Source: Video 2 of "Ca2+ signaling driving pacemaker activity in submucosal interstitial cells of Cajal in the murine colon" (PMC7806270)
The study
The authors image calcium in ICC-SM, cells lying along the submucosal border of the circular muscle, in tissue from mouse proximal colon. In most experiments the submucosal layer is separated from the muscle to avoid movement.

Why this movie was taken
To view calcium inside ICC-SM at high magnification (×60, spinning-disk confocal). The mice (Kit-iCre-GCaMP6f) express the calcium sensor GCaMP6f in ICC, brighter when calcium rises. No drug is mentioned for this movie. Left panel: GCaMP6f fluorescence in grey. Middle: software-detected areas of active calcium signal ('particles', blue), their centroids (purple) and initiation (firing) sites (green); an initiation site is a particle with no overlap with the previous frame's particles but overlap with those in the next 70 ms. Right: accumulation map of initiation sites, summed over the recording; an 'initiation-sites occurrence map' plotting sites over time is also labelled late in the movie. Printed clock 0.00 to 13.02 s, about 33 ms per frame. Scale bar 10 µm.

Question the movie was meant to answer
Where in the cells do calcium signals begin, and how are they arranged in space and time?

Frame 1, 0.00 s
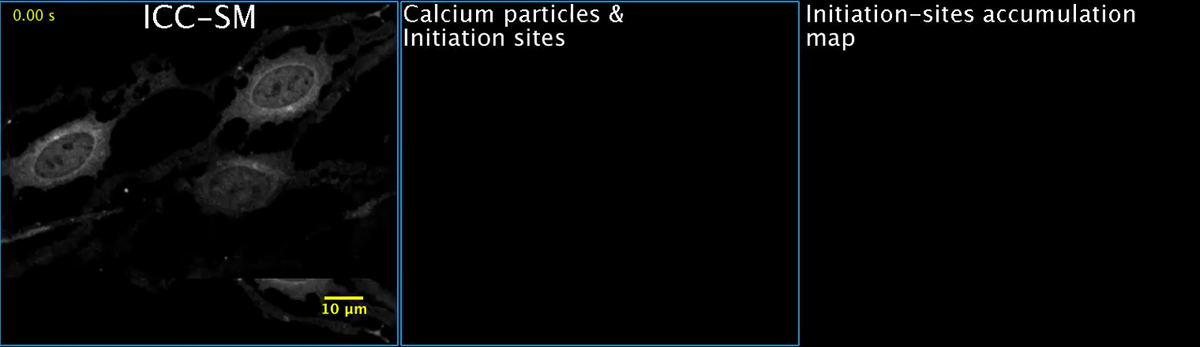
The cells here are ICC-SM, pacemaker cells that form a network along the submucosal face of the colon's circular muscle. Three cell bodies, each with an oval nucleus, give off thin processes that run toward and among their neighbours. The fragment at the lower edge is cut off along a straight line, so it is probably an image artefact, not a fourth cell. In ICC generally, the endoplasmic reticulum releases calcium in brief local bursts through IP3 and ryanodine receptors. That calcium opens Ano1 chloride channels in the nearby plasma membrane, and the resulting depolarization can open voltage-gated calcium channels, spread through gap junctions and pace the smooth muscle. With no drug mentioned, this recording should show spontaneous activity: whether each cell fires from one place or many, and whether sites and cells fire together.

At this moment the cells appear to be between calcium events. GCaMP6f gives a modest, fairly even signal in the cytoplasm, somewhat stronger around the nuclei and weaker inside them, while the processes are faint. The third cell, below the other two, is dimmer, which at rest could mean less sensor or a slightly different depth of focus. The brighter perinuclear rim probably reflects sensor distribution and cell thickness as much as calcium, so one frame cannot identify it as a release site. No active particles are marked and the accumulation map is empty, as expected at the start, since an initiation site is defined by comparison with neighbouring frames.

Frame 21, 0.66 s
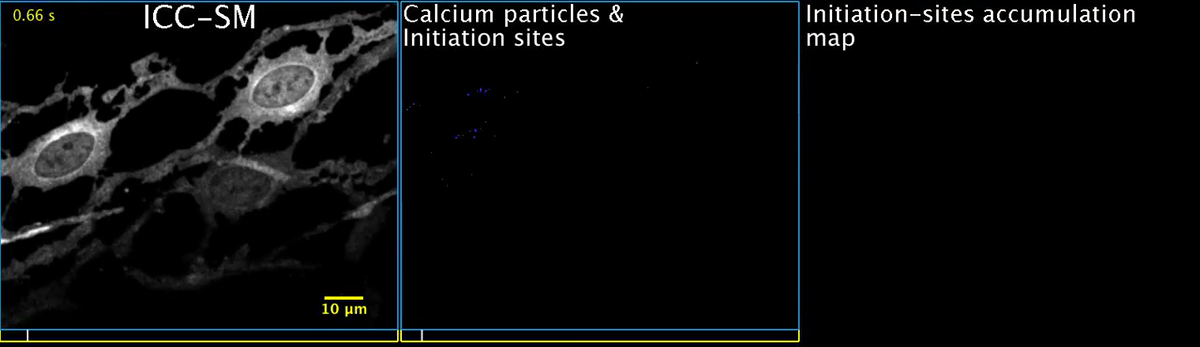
The ICC-SM network has begun a nearly synchronous calcium transient. The cells stay near baseline until about 0.5 s. GCaMP6f then starts up almost together in the left and upper right cells and their processes by 0.57 s, and by 0.66 s it is bright through both cell bodies and processes across most of the field. The processes above the left cell lead the two cell bodies slightly, by less than one frame. The sparse active particles cluster on the left, but no initiation site is marked yet.

Covering much of a roughly 100 µm field in about 0.1 s is faster than most diffusion-driven calcium waves. A depolarization shared through gap junctions, opening voltage-gated calcium channels and perhaps recruiting store release, is more likely. The third cell is joining too: its cytoplasm looks dim, but it is already about 70% above its own resting level, one or two frames behind its neighbours, and the band along its upper edge has brightened with them. Its nucleus has hardly begun to rise. Its dimness therefore probably reflects sensor content or focus, not a failure to respond.

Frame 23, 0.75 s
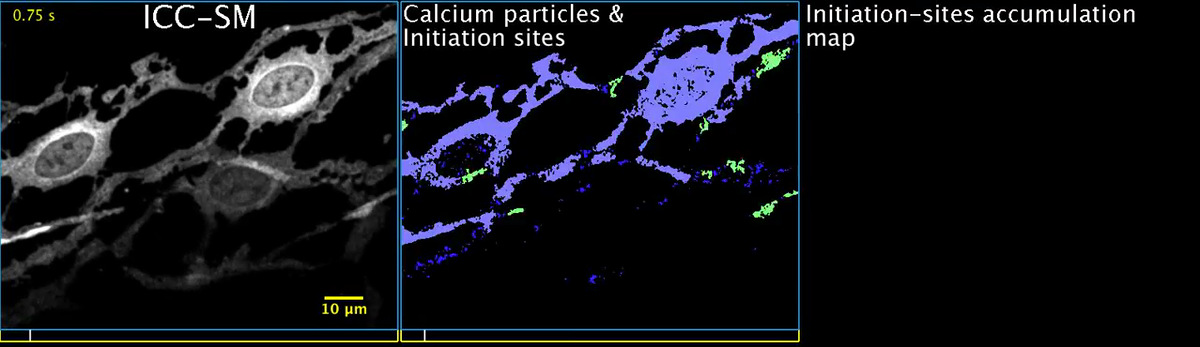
The calcium transient is still recruiting the network, and the upper right cell is now at or near full activation. By 0.72 s, the left cell's upper margin and processes, along with a process beyond the upper right cell, were marked as already active, while that cell's body and the strands between the cells were only just being marked as initiation sites. By 0.75 s these have merged into continuous activity, and new sites appear at the left cell's lower edge and in processes farther right.

The order of marking exaggerates the left cell's lead: GCaMP6f in the two cell bodies rises within about 10 ms, and the strands rise as early as either. Early activity on both sides argues against one wave sweeping across. Near-simultaneous depolarization, with local differences in calcium entry or release, fits better. The marking of nearly a whole cell body as an "initiation site" probably reflects broad threshold crossing within a frame or two, rather than one huge release site.

The third cell's body is not marked, yet its cytoplasm has more than doubled its resting signal by 0.75 s while its nucleus lags. The detector probably misses it because the cell is dim.

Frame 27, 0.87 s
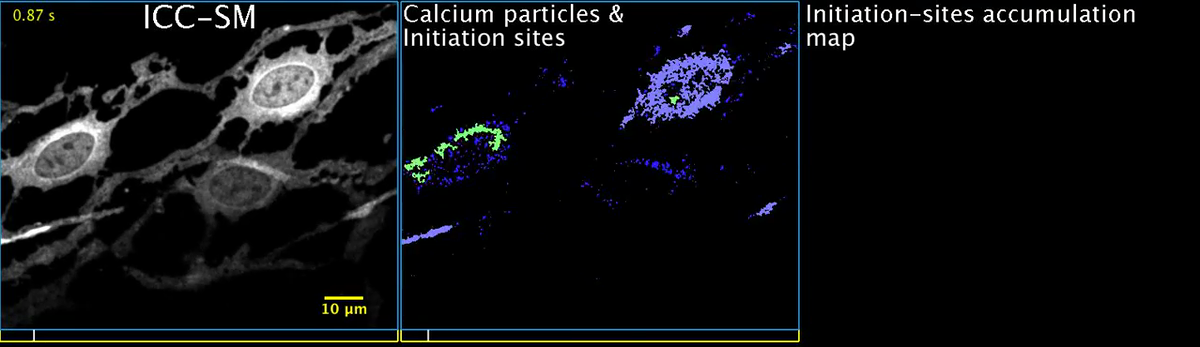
The ICC-SM are passing from the rising phase of the transient into its peak. GCaMP6f has stopped climbing in the processes and in the cytoplasm of the left and upper right cells and remains bright at 0.87 s, although marked activity peaks near 0.78 s and then collapses. The detector therefore probably reports rising signal rather than high calcium, so its silence here need not mean recovery; in related ICC recordings, particles were thresholded after differentiating the movie in time (PMC5889480).

The rise ends first in most processes, by about 0.84 s. Thin processes have a high surface-to-volume ratio, so calcium entering or released near the membrane would fill them quickly. The upper right nucleus has nearly caught up with its cytoplasm, but the left nucleus and the third cell's nucleus are still filling, probably by diffusion from the cytoplasm.

Several late "initiation sites", such as the left cell's upper margin, lie where activity was already marked. They are probably fragments of shrinking particles, not new release. The third cell is dim but responding fully: its cytoplasm is now about three times its resting level, a proportional rise at least as large as its neighbours'.

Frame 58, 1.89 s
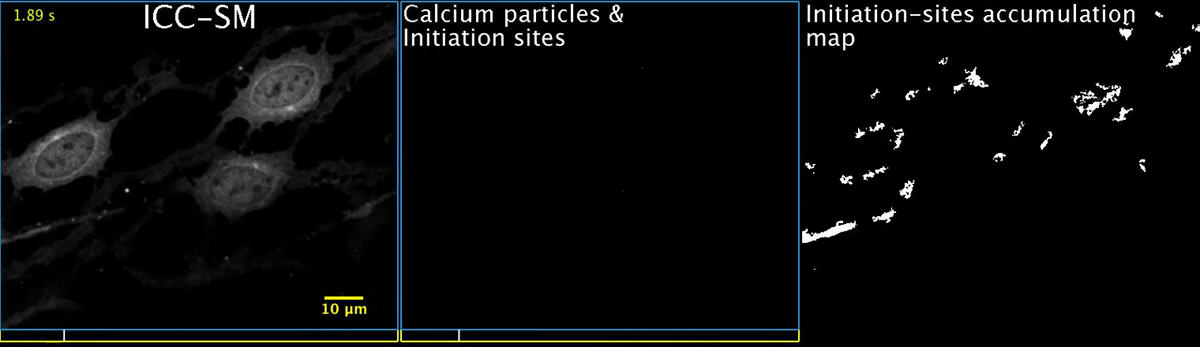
The ICC-SM have finished one network-wide calcium transient and returned close to rest, and one process has fired locally on the way down. GCaMP6f stays within about a tenth of its peak in the left and upper right cell bodies until about 1.2 s, while many processes are already fading by 1.0 to 1.2 s; the network nears baseline by 1.89 s. A peak held for several hundred milliseconds suggests sustained calcium entry or repeated release, probably during a shared depolarization; repolarization would then let SERCA and plasma-membrane pumps and exchangers clear the calcium, with the sensor's own off-rate slowing the apparent decay.

A thick process at the far right breaks step. From about 1.2 to 1.4 s it brightens by about 40% over several micrometres while the process beside it dims, then fades over the next few tenths of a second. The initiation site marked there at 1.41 s is thus a real local event, probably store release, since a shared depolarization would have lifted its neighbour too.

The third cell follows the others down: its cytoplasm is near rest by 1.89 s, while its nucleus, which peaked only at about 1.4 s, is still draining.

The accumulation map shows many separate sites, around cell bodies and along processes, favouring distributed firing over a single focus, though it probably retains the fragmentation artefacts.

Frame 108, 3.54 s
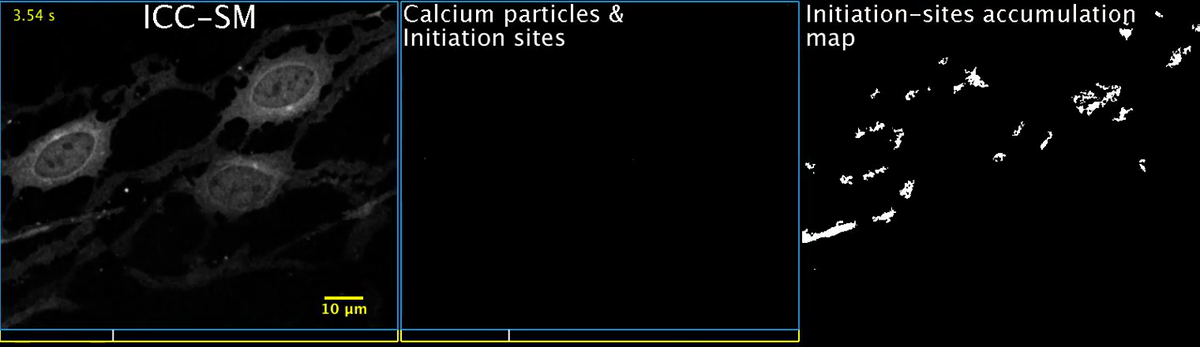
The ICC-SM network is resting between transients, and the last calcium is leaving the cell bodies. The upper right cell's nucleus is still about as bright as its cytoplasm at 1.89 s, then dims over roughly the next 0.6 to 0.8 s until the perinuclear rim stands out again; the other two nuclei drain over a similar time. Nuclear calcium probably leaves mostly through nuclear pores, behind the cytoplasm.

After that, no cell body or process fires visibly, and the accumulation map gains no sites. The many sites marked earlier therefore do not flicker independently in this pause; their activity is grouped into the shared event. The silence could reflect store refilling, recovery of voltage-gated channels, or simply the lack of a trigger.

The baseline is not flat, however. After dipping slightly below its starting level, GCaMP6f creeps up between about 2.3 and 3.5 s, by roughly a tenth in the left and upper right cell bodies and up to a third in the upper processes, without any local flash. This could be a slow calcium build-up toward the next event, but the third cell does not share it and the tissue shifts very slightly over the same time, so a small change of focus as the muscle relaxes could also produce it.

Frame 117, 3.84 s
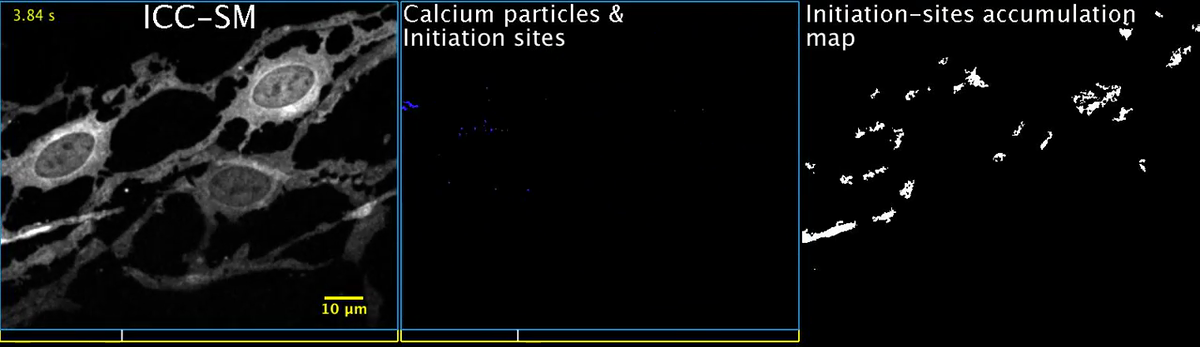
The ICC-SM network is firing its second calcium transient, about 3.2 s after the first began. Calcium stays near rest until about 3.72 s. GCaMP6f then rises together in the left and upper right cells and their processes, is clear by 3.75 to 3.78 s, and is strong across the network by 3.84 s. The left and upper left processes lead those on the right by about one frame, as fine a difference as 33 ms per frame allows, and the two cell bodies rise within about 10 ms. This again favours shared depolarization with voltage-gated calcium entry, perhaps amplified by store release. One interval cannot establish a regular rhythm.

The nuclei lag their cytoplasm: the upper right one slightly, standing out as a darker oval, the left one more, and the third cell's most of all, having barely begun to rise. This fits calcium rising first in cytoplasm and entering the nucleus by diffusion. The third cell's cytoplasm is dim but has already doubled from rest, so the cell is taking part, one or two frames behind.

Only scattered particles, mainly in processes near the left cell, are marked, and no initiation site has been added. The detector therefore trails the real onset, so the first sites it marks need not be where calcium first rose.

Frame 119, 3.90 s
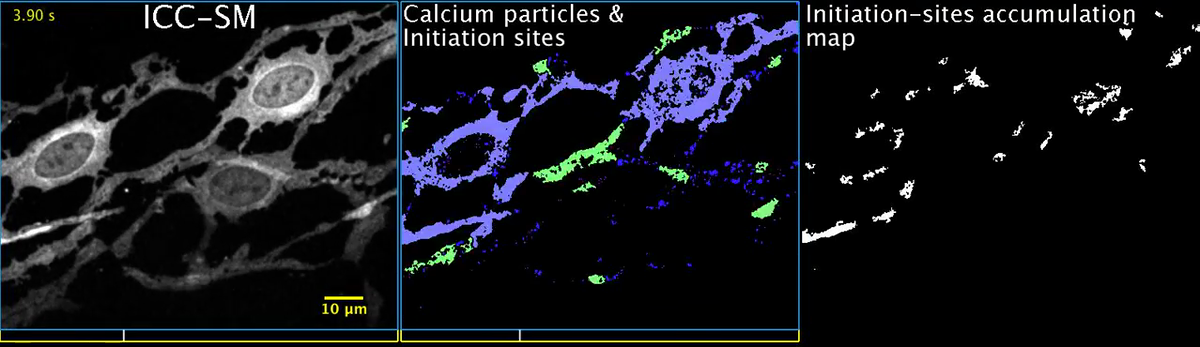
The second calcium transient is still building across the ICC-SM network. GCaMP6f in the left and upper right cells was already high at 3.84 s and climbs only a little further, so the sudden spread of marked activity is mostly the detector catching up rather than new cells switching on. By 3.87 s separate initiation sites are marked almost at once around the left cell, along its processes, and on the upper right cell and processes beyond it. By 3.90 s many have merged into activity covering both cell bodies. The strand between them, a band at the third cell's edge and dimmer lower processes are marked only then.

The strand was also marked after the left cell's margin in the first transient, but its GCaMP6f rises as early as the left cell's both times. Its late marking therefore reflects a dim, thin region crossing threshold later, not a recruitment order. Widely separated early sites again favour a shared electrical trigger over a single spreading wave.

Much of the left nucleus remains unmarked, consistent with delayed calcium entry. The third cell's body is also unmarked although its cytoplasm is still climbing and has more than doubled, so the map of sites will undercount dim cells. The accumulation map has not yet added these sites.

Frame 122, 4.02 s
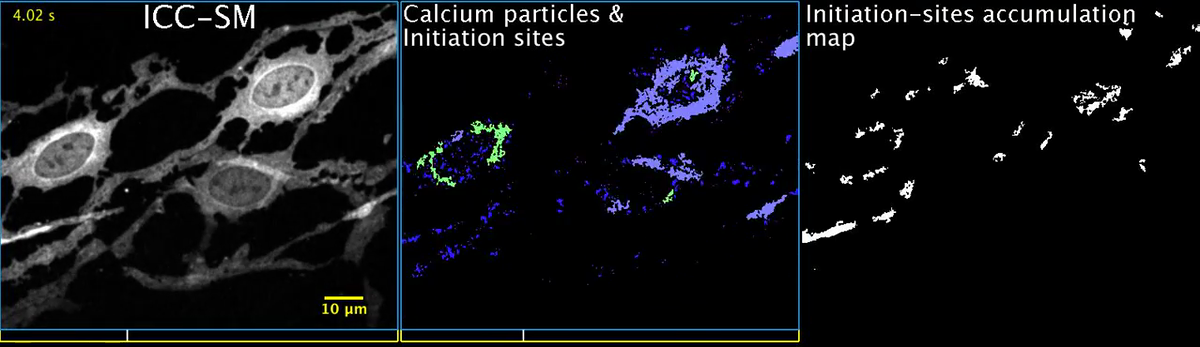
The second calcium transient reaches its peak in the left and upper right cells and their processes. Marked activity is broadest at 3.93 to 3.96 s, when it joins both responding cells through the strand between them, and by 4.02 s it has mostly collapsed while GCaMP6f stays bright. The same sequence followed the first transient, so the cells are at the top of the transient, not yet clearing.

The upper right nucleus is marked across by 3.96 s, close behind its cytoplasm, whereas the left nucleus is only sparsely marked and still filling, as slower diffusion into it would predict. A process at the far right and the third cell are still climbing as well.

The third cell's perinuclear cytoplasm becomes marked in patches from 3.93 s, though its nucleus stays unmarked. Its signal is low, but the proportional rise is as large as in its neighbours, so less sensor or poorer focus explains the weak appearance better than weak coupling does. A true delay of a frame or two may remain.

The left cell's rim is labelled as initiation sites at 4.02 s, although it was already active at 3.96 s. This is probably flicker around threshold, though a brief second release cannot be excluded.

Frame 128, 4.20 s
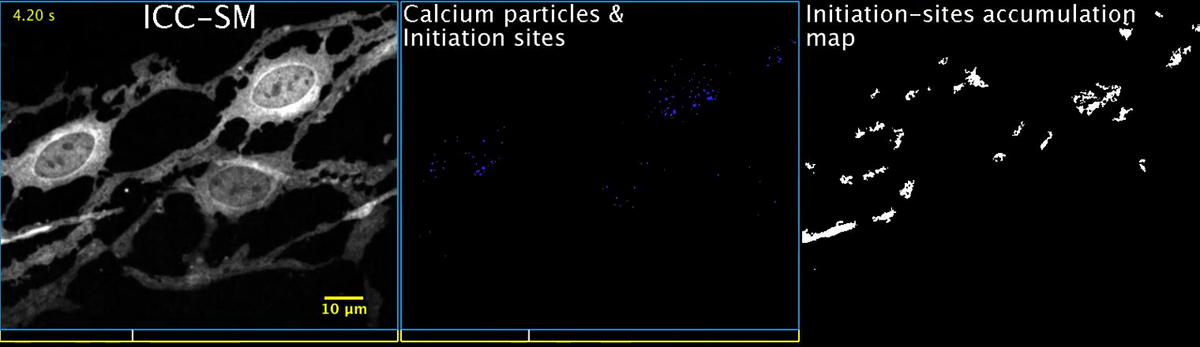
The ICC-SM network is just past the peak of its second calcium transient, and clearance has begun where surface-to-volume ratio is highest. By 4.20 s GCaMP6f has lost about a sixth of its rise in the brightest lower left process and about a tenth in the left and upper right cell bodies, while marked activity shrinks to specks by about 4.14 s. Calcium entry or release is therefore starting to fall behind SERCA and the plasma-membrane pumps and exchangers. The third cell's cytoplasm, by contrast, is only now peaking, and calcium is still entering its nucleus and the left cell's.

The last marked activity lies in the upper right cell body and a process beyond it. The cell's lower rim is labelled as an initiation site at 4.05 s, although it was already active at 4.02 s, and no fresh local brightening accompanies it. This strengthens the view that such late labels at the rims are fragments of fading particles, not second release events.

The accumulation map gains no obvious sites, so it cannot yet show whether the two transients share initiation sites.

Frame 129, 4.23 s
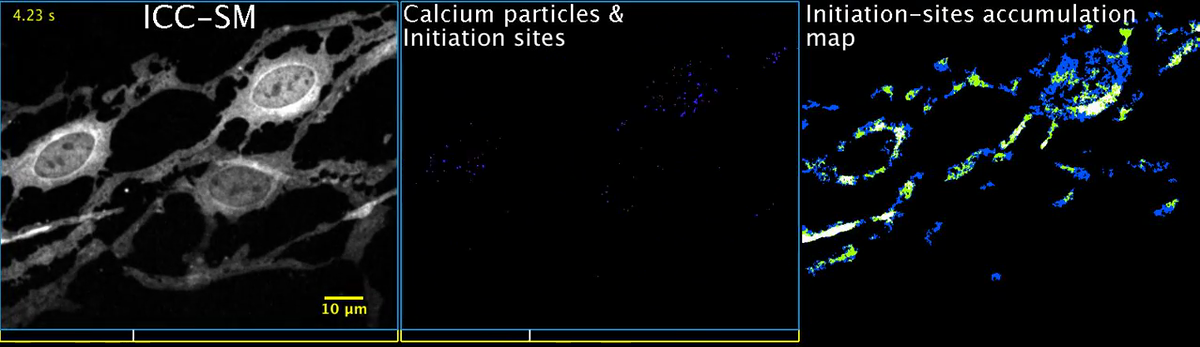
The ICC-SM are in the early decline of their second calcium transient: GCaMP6f is almost unchanged from 4.20 s, and only specks of activity remain marked. The new information is in the accumulation map, which updates all at once. This is not a burst of firing at 4.23 s.

The map now has graded levels, probably the number of times each place was counted. Nearly all the sites mapped before this update carry the higher levels, including a lower left process, the upper right cell's lower rim and strands leading from it. New low-count areas extend around them, which suggests partly repeatable sites within a distributed pattern. Locally clustered channels or ER release sites could explain this, but so could bright regions that cross threshold easily. The lower rim's count probably includes the late fragment at 4.05 s.

Sites ring the left nucleus, which fills slowly, but spread over the upper right one, which brightens almost with its cytoplasm, perhaps because cytoplasm above or below it contributes to the signal. The third cell's body contributes few, as expected for a dim cell that responds fully but is seldom marked.

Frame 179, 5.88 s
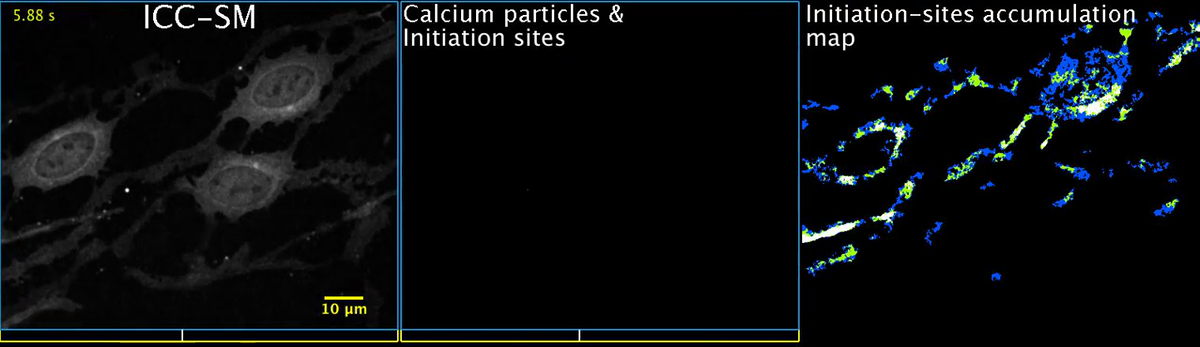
The ICC-SM network clears calcium from its second transient, but the third cell fires again locally on the way down. By 4.50 s the left processes have lost about half their rise; the left and upper right cell bodies reach that point near 4.7 s, and the network nears rest by about 5.3 to 5.6 s. This fits shared repolarization followed by SERCA and plasma-membrane clearance, with processes ahead of cell bodies and nuclei behind their cytoplasm.

Between about 4.3 and 4.7 s the upper edge of the third cell brightens again while the rest of the network dims. Initiation sites are marked along it at 4.44, 4.50 and 4.68 s, and at the last of these the local signal climbs by about a third in 0.1 to 0.15 s. These are probably local release events, as in the far-right process during the first decay, and they show that sites can fire without the whole network.

The third cell's nucleus also rises through this time, peaks near 4.65 s, matches its cytoplasm until about 5.3 s, then darkens. Slow diffusion probably accounts for most of this, helped by the extra release beside it. The map gains nothing obvious.

In the pause that follows no cell fires.

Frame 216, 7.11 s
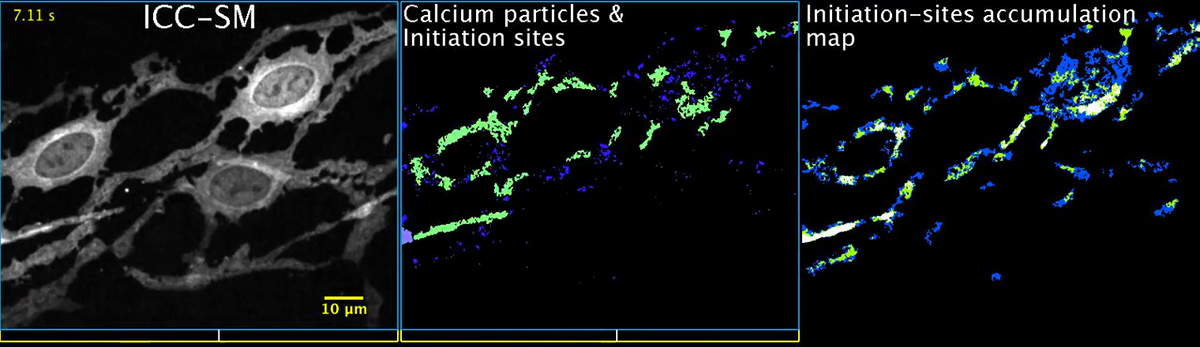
The ICC-SM network rests, then fires its third calcium transient. No cell visibly fires through 6.90 s, though GCaMP6f again creeps up slightly in the left and upper right cells and upper processes before onset; by 7.11 s it is bright in cell bodies and processes across the field. Onset is about 3.2 s after the second, close to the previous interval. Two similar intervals suggest a rhythm of roughly 18 per minute, near the 16 per minute reported for slow waves in mouse colon (PMC3796268), consistent with pacemaker activity.

The first few sites are marked mainly around the left cell and its processes at 7.08 s. By 7.11 s initiation sites appear together at separated places: the left cell's rim, the lower left process, strands between cells, and the upper right cell's lower rim. Many coincide with heavily counted places in the accumulation map, strengthening the case for repeatable sites firing under a shared depolarization, although bright regions may still cross threshold first. The map has not yet added this event.

The third cell's body is unmarked, but its cytoplasm has already made most of its rise, less than a frame behind the upper right cell. Its nucleus and the left cell's are well behind their cytoplasm, as delayed diffusion predicts; the upper right nucleus lags only slightly.

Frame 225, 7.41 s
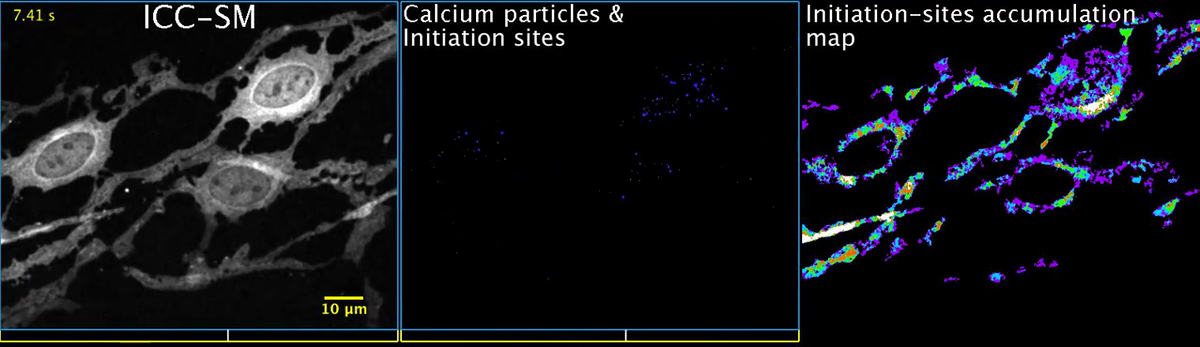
The ICC-SM network completes the rise of its third calcium transient and passes its peak. By 7.14 s activity joins both strongly responding cells through the strand between them, while lower processes and the third cell's perinuclear cytoplasm are only starting to be marked. By 7.20 s that cytoplasm forms an active ring around an unmarked nucleus. GCaMP6f in the third cell rises less than a frame behind the upper right cell and by a similar proportion, so its late marking mostly reflects a dim cell crossing threshold slowly. Marked activity collapses by 7.26 s, last in the upper right cell. At 7.41 s the cell bodies are still near their peak while several processes have begun to clear.

The map updates at 7.41 s, now outlining the third cell, so firing is distributed across all three. Its highest counts lie in a lower left process and along the upper right cell's lower rim. Both were relabelled as initiation sites after already being active, at 7.20 and 7.26 s respectively, and the third cell's whole ring was relabelled in the same way at 7.23 s. Fragmentation therefore probably inflates these apparent hotspots, and map levels do not simply count transients.

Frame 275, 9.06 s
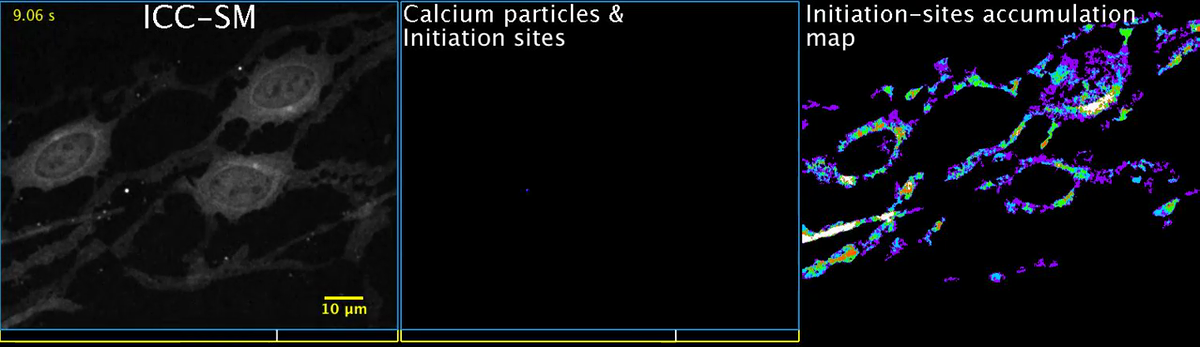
The ICC-SM network clears its third transient and returns to rest. By 7.68 s GCaMP6f has lost about half of its rise in the left processes but less than a third in the cell bodies; the bodies reach half by about 7.85 s, and the network is near baseline by about 8.2 to 8.5 s. This repeats the earlier order, consistent with a shared repolarization followed by SERCA and plasma-membrane clearance. The event is slightly shorter than the second transient, most clearly in the processes.

The third cell's nucleus again lags: it peaks near 7.8 s, matches its cytoplasm, then darkens, and the left nucleus also trails. The band along the third cell's edge fades later than the processes, with that cell's own cytoplasm, so it may be a thick part of the third cell instead of a neighbour's overlying process. It leaves a persistent spot that is probably static sensor. No local event like those in the first two decays is seen here.

No cell fires in the pause, and the map gains no sites. The lone particle at 9.06 s falls on an unchanging bright speck between cells, so it is not a calcium event.

